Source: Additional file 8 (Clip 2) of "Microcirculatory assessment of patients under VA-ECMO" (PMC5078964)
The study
The authors record the small blood vessels under the tongue of adult intensive-care patients in cardiogenic shock who are supported by veno-arterial extracorporeal membrane oxygenation (VA-ECMO), at several times during support, and compare patients grouped by ICU outcome.

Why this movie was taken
It is an example clip from one patient of the non-survivor group, recorded at the first time point (T1, within 24 h of VA-ECMO insertion); a companion clip shows a survivor. A hand-held CytoCam incident dark field microscope was placed on the sublingual mucosa without applying pressure. Single greyscale panel, no dye; in this kind of imaging, haemoglobin absorbs the light, so red blood cells and the vessels they fill look dark on a bright background. The paper calls vessels up to 25 µm wide small and those over 25 to 100 µm large. Recordings last 3 to 5 s; the frame interval is not stated. The camera's full field is 1.55 × 1.16 mm, but whether this clip shows all of it is unsure; no scale bar or clock.

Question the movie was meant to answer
How densely are vessels distributed in this field, which of them carry moving blood, and how does the flow look in small and large vessels?

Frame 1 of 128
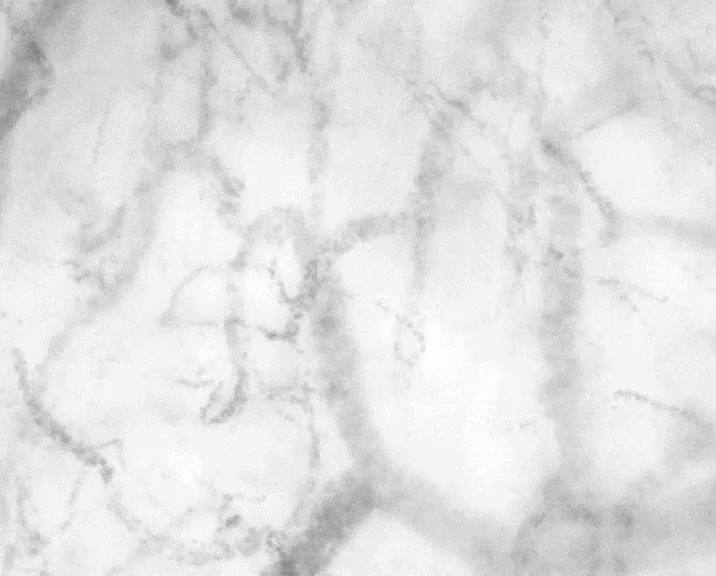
The sublingual mucosa is fed by arterioles that branch into capillaries, where red cells pass nearly in single file and release oxygen to the surrounding tissue before draining into wider venules. Because haemoglobin provides the contrast, only vessels holding red cells show; a capillary that is empty or carries only plasma is invisible. In cardiogenic shock, VA-ECMO takes over much of the heart's pumping, but restored systemic flow does not guarantee capillary perfusion. The clip probes that gap in a patient who later died, within a day of cannulation.

At this moment, red cells fill several broad, branching vessels, probably venules, which join in the lower part of the field. Between them, the small vessels are sparse and unevenly spread: a few tortuous segments and a tiny loop, many of them beaded or broken, as if red cells sit in clumps separated by plasma gaps. Large patches of tissue show no filled capillary, so oxygen would have farther to diffuse there. The broad vessels look pale and soft-edged, which could reflect their depth or focus, or perhaps diluted blood. A single frame cannot separate moving from stalled cells; shifts in these gaps over the next frames will.

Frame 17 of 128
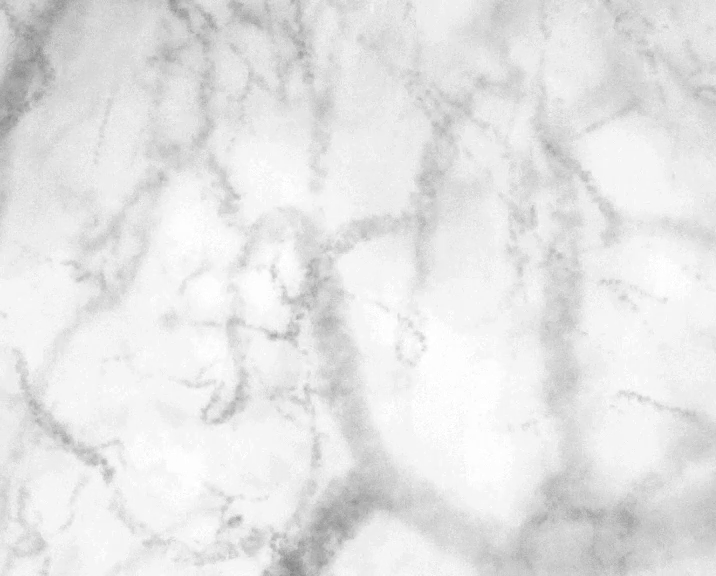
Red cells are moving through part of the small-vessel network, but very unevenly. The thin arched capillary left of the central broad vessel was filled along its length at the start; the tail of its red-cell column then moves steadily toward the broader loop, leaving a pale stretch behind it. Plasma is probably following the cells, so the vessel is open but carries little oxygen for now. In the upper network, red-cell clumps slide down the narrow vertical vessel into the fork's crown, with plasma gaps between them.

Other vessels do not share this flow. The beads of the tiny loop and lower hairpin and the lumps of the lower far-left oblique vessel keep their places, which suggests stalled cells. Among the broad vessels, the right-hand one carries its mottling slowly toward the lower junction, roughly 40–80 µm/s if the clip shows the full field and lasts 3–5 s. The upper part of the central broad vessel hardly moves.

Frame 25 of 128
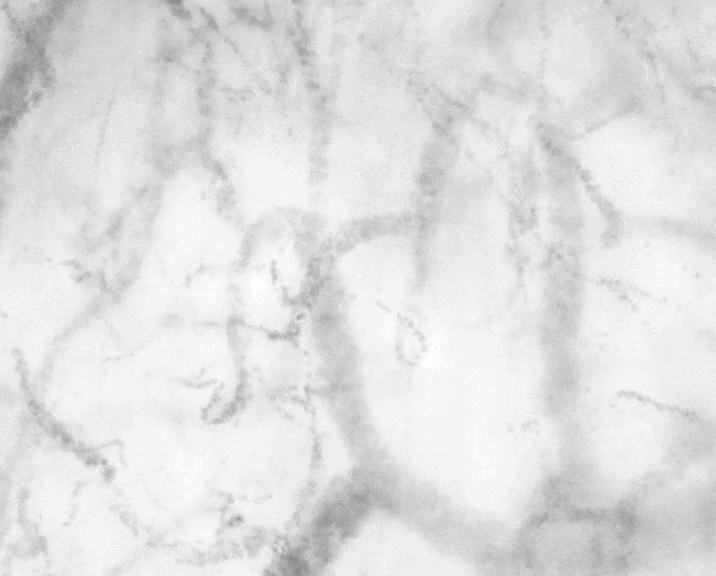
The thin arched capillary left of the central broad vessel keeps losing red cells. The last of its column moves on toward the broader loop, and no fresh column enters behind it. The arc looks a little clearer in the final frame only because that whole frame is darker, so it should not be read as refilling. The capillary is probably still open and carrying plasma, with red-cell supply from upstream running low.

The forked vessel at upper left stays filled while clumps and plasma gaps move through it. They descend the narrow vertical vessel, enter the crown and continue down the left limb, which suggests that the crown collects blood from above. In the upper network, red cells also come to mark a short cross-segment.

The lower hairpin and tiny loop keep their beads in place, and the capillary beside the right-hand broad vessel barely creeps. Arrest is becoming likelier in the first two.

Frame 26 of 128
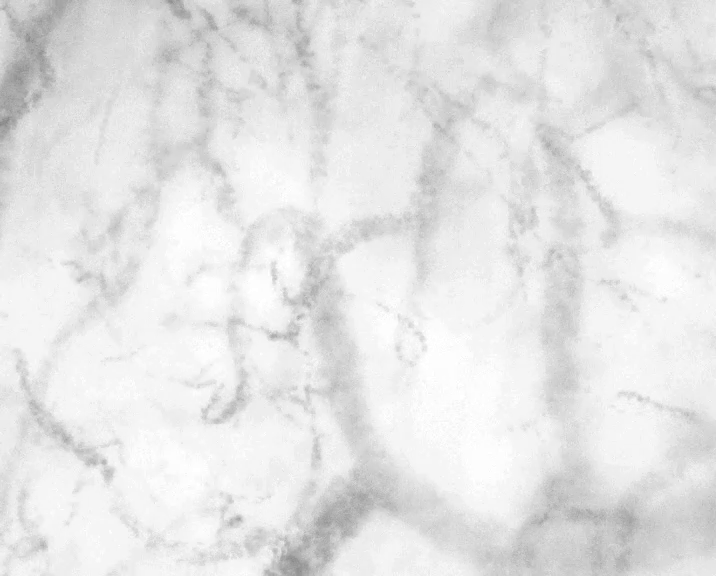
The small vessels show no clear change in perfusion over this single frame, about 0.02–0.04 s if the clip lasts 3–5 s. Red cells in capillaries typically travel at hundreds of micrometres per second, so they would advance only roughly a cell length or two. The lower hairpin, the oblique vessel at far left and the right-hand capillary keep their red-cell columns, as they have done throughout, but one frame adds little to the case for arrest.

The thin arched capillary left of the central broad vessel looks paler and more broken, but the surrounding tissue brightens too. This step is therefore a change in image brightness rather than red cells leaving; the slower loss of its column is the real event. The broad vessels remain filled. Sparse red-cell-filled capillaries between filled large vessels remain the firmer finding.

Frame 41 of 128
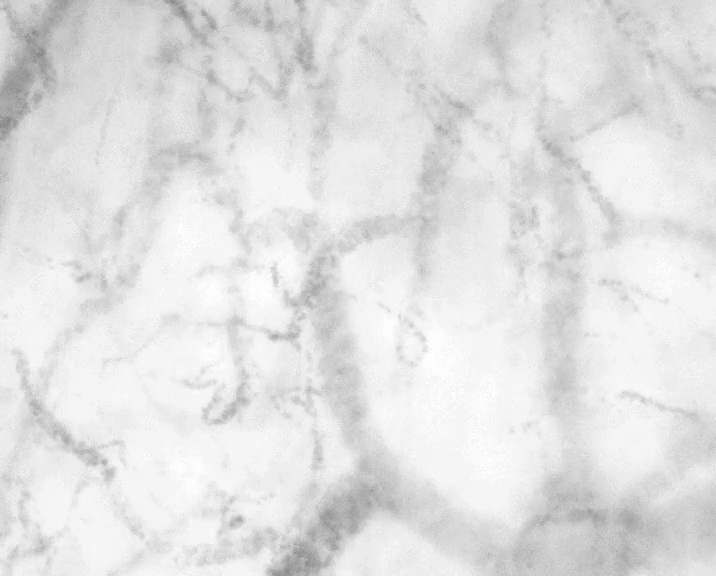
Red cells are draining out of the right limb of the forked vessel at upper left without being replaced. Its column moves up into the crown and on toward the left limb, and the trailing edge follows until only faint remnants are left. The short branch that would refill this limb from above is still almost empty, so plasma probably takes the place of the cells. The crown and left limb stay filled because the narrow vertical vessel also feeds them, although its own column is thinning. Flow from several small vessels converges here, which suggests a small collecting venule.

A zigzag cross-segment nearby gains a clearer beaded column, so red cells are unequally shared between neighbouring open vessels.

In contrast, the beads of the lower hairpin and tiny loop have not shifted in roughly 0.9–1.6 s, so these vessels are probably arrested. The right-hand broad vessel's mottling moves downward faster than before, while the upper part of the central broad vessel stays almost still.

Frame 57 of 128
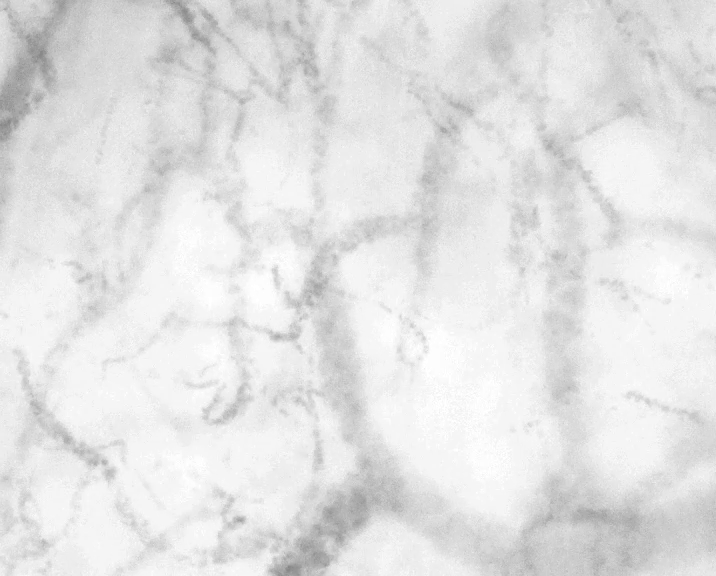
Red cells are re-entering a short branch of the upper network, just above the emptied limb of the fork. A column appears near its junction with the beaded cross-segment, extends downward and darkens into a nearly continuous band. Cells reach the junction along the cross-segment from the narrow vertical vessel, and others appear to come from the zigzag side. They travel down the branch at roughly 120–250 µm/s on the assumed scale and timing, so this capillary was open and plasma-rich rather than closed.

A second empty capillary also fills. From the junction at the foot of the fork's left limb, a front of red cells runs outward along the faint horizontal capillary at far left and nears its visible end, a true recruitment of red cells.

The fork's crown becomes paler at its right shoulder, and a short horizontal capillary farther down fades. The hairpin and tiny loop still hold their beads in place, and the right-hand broad vessel keeps moving slowly downward.

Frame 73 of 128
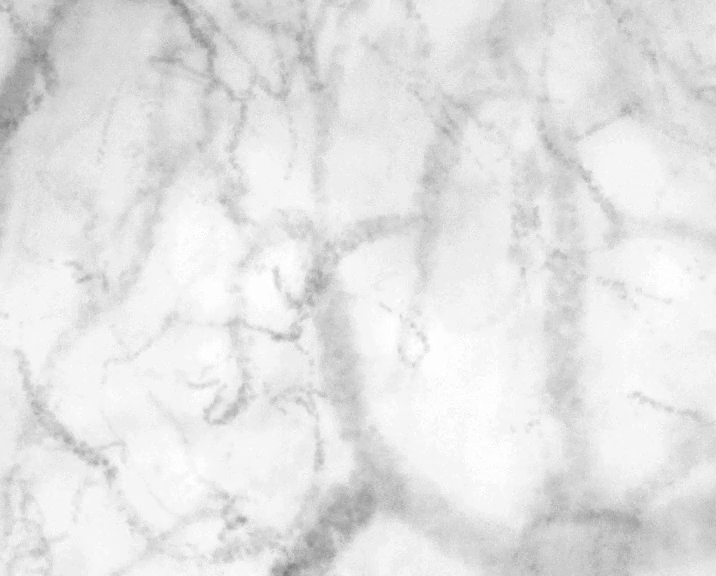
Red cells keep advancing down the short branch that had begun refilling beneath the beaded cross-segment. Its column nearly joins the segment below and persists as a beaded, winding line, which supports downward flow into a vessel that had stayed open but plasma-rich. The vertical vessel beside it is also becoming denser with red cells, so supply to this part of the network is rising. A thin vertical capillary below the zigzag carries short trains of cells downward, more densely than before, at perhaps 230–440 µm/s on the assumed scale. Functional capillary density here depends on the moment sampled, since an unseen vessel need not be closed.

The beaded column above the middle broad vessel fades, and the strand leading to the tiny loop thins slowly. Uneven red-cell partitioning remains the likeliest explanation.

The hairpin, the tiny loop and the lower far-left oblique vessel still hold the same bead pattern, so arrest there is now likely. The right-hand broad vessel slows its downward movement.

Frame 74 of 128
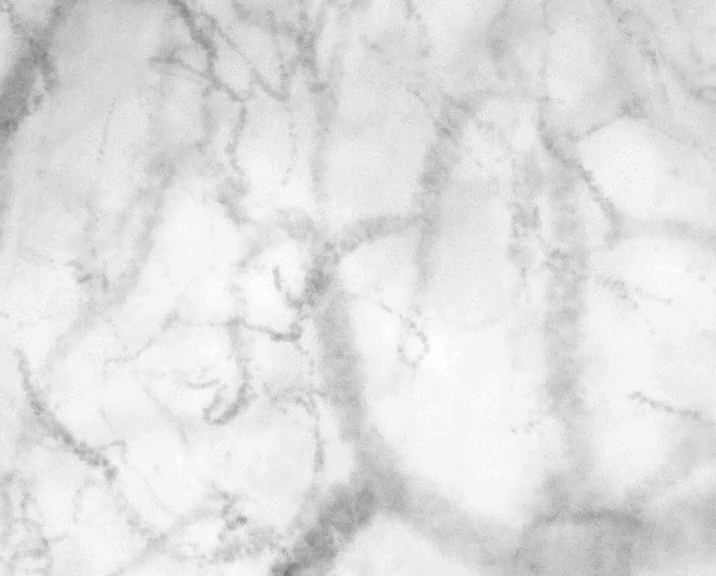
The small-vessel network shows no clear change in perfusion across this single frame, which lasts only about 0.02–0.04 s if the clip runs 3–5 s. The oblique vessel at far left keeps its tightly packed, lumpy column of red cells, and the hairpin stays filled around its bend. Over so short a step, cells moving slowly would barely shift, and a steady packed stream would look much the same, so neither vessel can be called stalled from this pair.

The tissue background changes slightly in shade around these vessels, so small differences in the faintest capillaries are not reliable signs of filling or emptying. The strand leading to the tiny loop again shows a few faint beads, so its loss in the last note may have been partly a visibility effect. The refilled branch of the upper network still holds its beaded column, and the broad vessels remain filled.

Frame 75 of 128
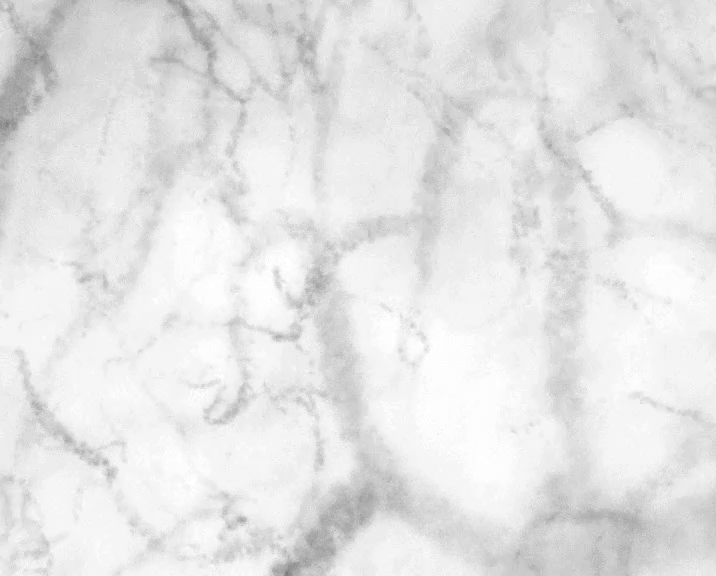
The small vessels show no clear change in red-cell supply over this single frame. The faint thin capillaries, including the arched one left of the central broad vessel and the string of cells below the zigzag, look paler and more broken, but the surrounding tissue brightens with them. This is therefore probably a loss of contrast rather than red cells leaving.

The better-filled vessels hold through the brightening. The far-left oblique vessel keeps its lumpy column, with clumps at its lower end in the same places as at the start of the clip, and the hairpin stays filled around its bend. One frame cannot show arrest, but the unchanged pattern over the clip so far makes it likely. The broad vessels remain filled, so the contrast between well-filled large vessels and sparse, patchily filled capillaries still stands.

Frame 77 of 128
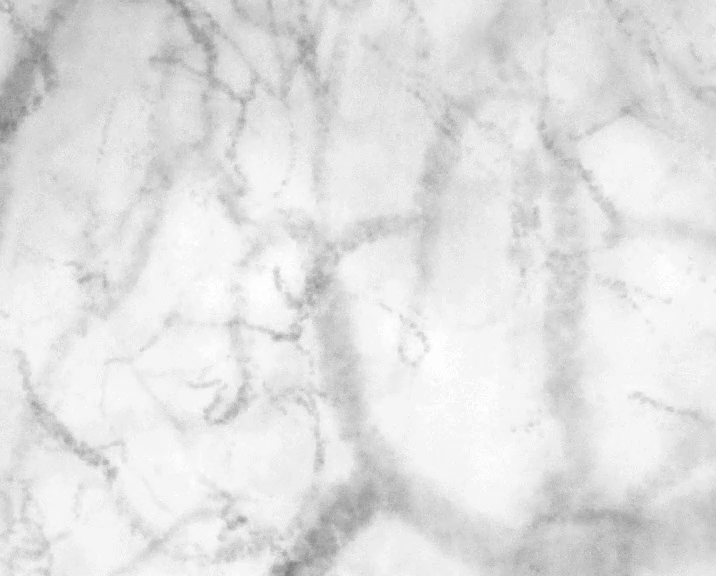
A delicate branching set of capillaries between the far-left oblique vessel and the hairpin comes back into view, with one limb running obliquely below the hairpin and another descending from the same junction. These lines return along much of their length over two frames, about 0.05–0.08 s if the clip lasts 3–5 s, with no advancing front. The image darkens over the same step, so cells already there are becoming easier to see, not arriving now. The string below the zigzag returns in the same way.

Visibility is not the whole story of these capillaries. They were fainter at the start of the clip, and small trains of red cells have since been passing through them toward the foot of the fork's left limb and toward the arched capillary. Over a longer span, their red-cell supply has therefore grown. The far-left oblique vessel and hairpin keep their packed columns, unchanged since the start.

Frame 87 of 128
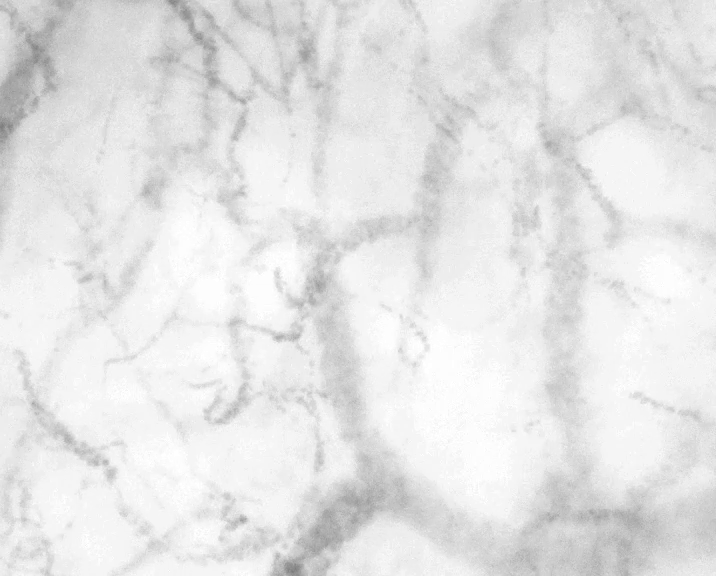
The forked vessel at upper left is still perfused, but its red cells arrive in uneven clumps. A dense clump builds at the left bend of its crown and persists while the limb just below it pales, leaving a gap above the remaining column farther down. Darkening beside paling cannot come from overall brightness alone. The gap is probably plasma, and its growth downward fits the flow already seen from crown to left limb, although the clump itself hardly advances. Cells may be slowing or accumulating at the bend.

Elsewhere in the upper network, the short connection to the zigzag's right arm loses its cells while the adjacent oblique capillary keeps a clear column, consistent with unequal partitioning at branches. Red cells also mark the capillary above the hairpin more continuously as they creep toward the arched capillary.

The hairpin and lower far-left vessel keep their beads exactly in place, so their blood is probably arrested. The right-hand broad vessel still moves downward beside this patchy capillary supply.

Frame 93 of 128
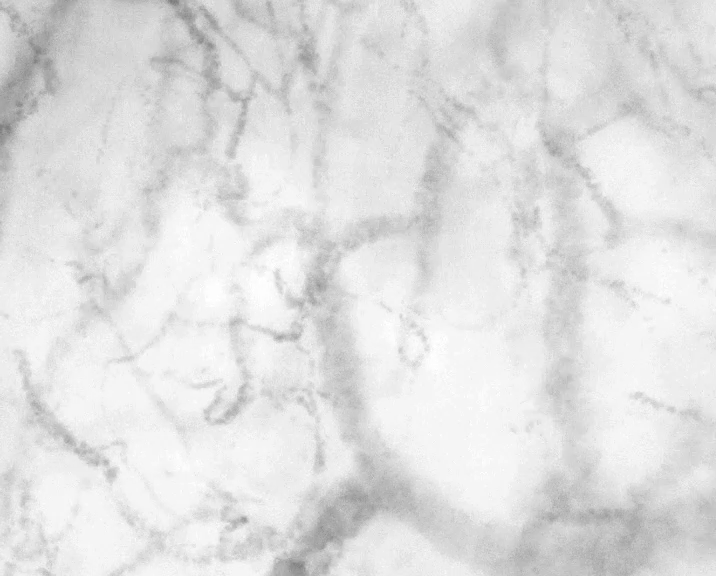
Red cells advance down the short branch beneath the beaded cross-segment as a dense, smooth column, and its lower end moves steadily toward the fork's right shoulder. The scattered beads ahead of it clear, leaving a gap, while the shoulder darkens. A packed train is following a plasma-rich stretch down an open capillary. It covers about 35 µm in about 0.15–0.25 s, if the clip shows the full field and lasts 3–5 s. The vertical vessel that feeds the cross-segment has also become dense with cells, so the train reflects a richer supply from upstream.

The clump at the fork's left bend, which had hardly advanced before, now lengthens into the pale limb below. The column beyond the gap also shifts downward, so cells paused or bunched there rather than becoming blocked. The connection to the zigzag's right arm regains its cells, so its earlier loss was brief.

The hairpin and tiny loop keep every bead in place beside this flow, and the right-hand capillary only creeps, so arrest or near-arrest there is likely.

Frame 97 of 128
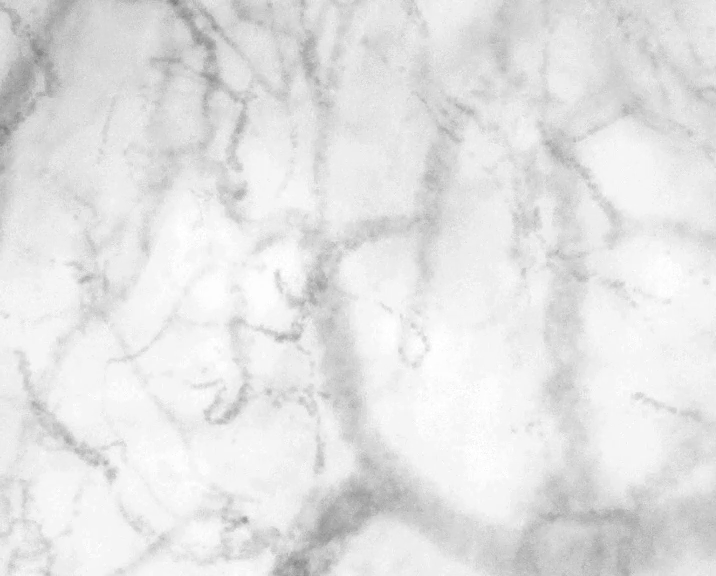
The packed red-cell train in the short branch beneath the beaded cross-segment keeps moving downward and has nearly reached the fork's right shoulder. Its lower end curves closer in each frame, narrowing the plasma gap, while the shoulder's red cells gather into a denser clump. Steady advance in one direction confirms open, directed flow here. The train moves about 20–30 µm, or very roughly 150–300 µm/s if the clip shows the full field and lasts 3–5 s, within the usual range for capillaries. This branch is therefore not stagnant, even though its red-cell supply is intermittent.

The neighbouring limb below the cross-segment's junction also gains a clearer beaded column, while the clump at the fork's left bend thins as cells move on. The right-hand broad vessel has quickened too, so the faster flow is not confined to this branch. The hairpin and tiny loop keep their beads in place, which points to arrest only a few hundred micrometres away.

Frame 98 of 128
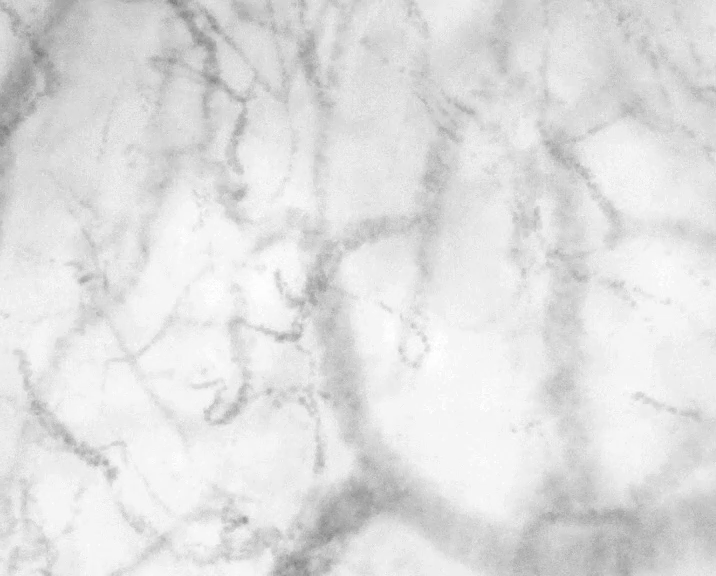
The capillaries between the far-left oblique vessel and the hairpin did not fill in this single step; red cells already there became easier to see. Fine lines sharpen together along their lengths, with no advancing front: the limb running up and to the left from the junction above the hairpin, the one descending from it, and the thin capillary beside the lower end of the far-left vessel. The whole image darkens with them, and cells would move only about 4–7 µm per frame in the upper branch and perhaps 12–17 µm in these limbs, far less than the lengths that appear.

These thin, pale columns do carry flow. In the preceding frames, small trains of cells run up the limb toward the junction at the foot of the fork's left limb, so supply is sparse but moving. The far-left vessel and hairpin keep their clumps in the same places, as they have since the start, in keeping with arrest.

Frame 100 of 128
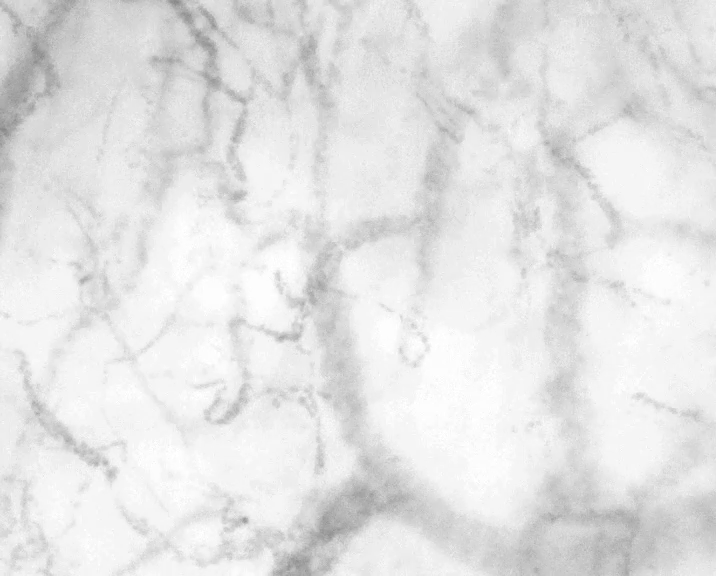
The packed red-cell train in the short branch beneath the beaded cross-segment keeps moving downward, so this capillary remains openly perfused. Its leading end advances over both steps and narrows the plasma gap above the fork's right shoulder, where the dense clump stays almost in place. The cells move perhaps 10–15 µm in two frames, about 0.05–0.08 s if the clip lasts 3–5 s, which fits the earlier speed estimate. A few scattered cells just left of the shoulder fade meanwhile; they may have moved on, but that tissue also brightens.

The faint horizontal capillary at the far left and the thin curved one above it stand out more clearly, though no new front enters in these two frames. The horizontal one was filled earlier by a front coming from the fork's foot, and bands of cells are still moving outward along it. The tiny loop and far-left vessel look smoother, but this softening affects several vessels at once and their beads have not shifted, so it does not show that flow has resumed. The hairpin also holds its pattern.

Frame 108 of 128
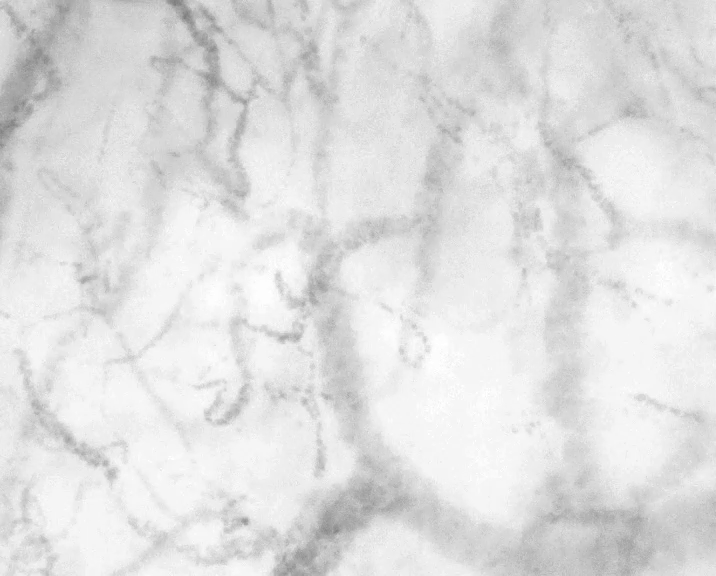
Red cells from the short branch now reach the fork's right shoulder and turn into its crown. The packed train closes the plasma gap within the first few frames, then fills a smooth bend curving toward the crown. A clump in the left limb meanwhile shifts progressively downward, so blood passes from branch to crown to left limb. The oblique band linking the shoulder with the crown is this newly filled route.

The thin arched capillary, emptied earlier in the clip, is also refilling: cells advance along it from its far end toward the broader loop, so it had stayed open. Farther left, a train of cells enters the narrow capillary hairpin at its tip and runs down it, several times faster than in the branch, while the strand below pales.

The tiny loop looks beaded again, so its smoothing at frame 100 was probably optical, and its beads are where they were. The lower hairpin is likewise unmoved. The right-hand broad vessel keeps moving downward, faster than at any earlier time.

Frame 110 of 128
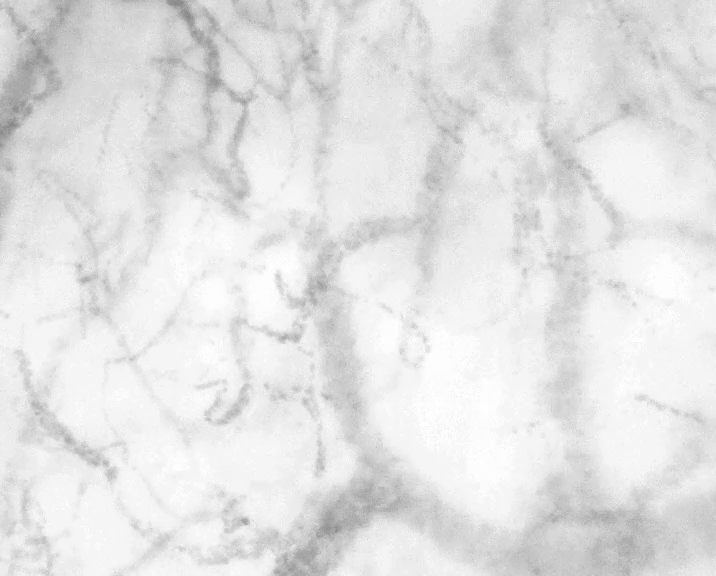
Red cells in the narrow far-left capillary hairpin move from its tip into the strand below. The paired limbs near the tip fade while a thin column lengthens downward, until a nearly continuous line reaches the beaded cluster near the lower junction. Paling above and filling below fit the downward trains already seen here, which cover roughly 10–20 µm per frame, about 260–800 µm/s on the earlier assumptions. The apparent gain of about 100 µm in only two frames is faster than that. Thin lines in the upper network also sharpen, so better visibility probably exposes part of this strand.

The refilled short branch stays continuous around its bend into the fork's crown, consistent with the branch-to-crown route, while the crown's left bend loses its distinct clump. The lower hairpin and the lower far-left oblique vessel keep their packed columns in place, so fast and arrested small vessels lie side by side.

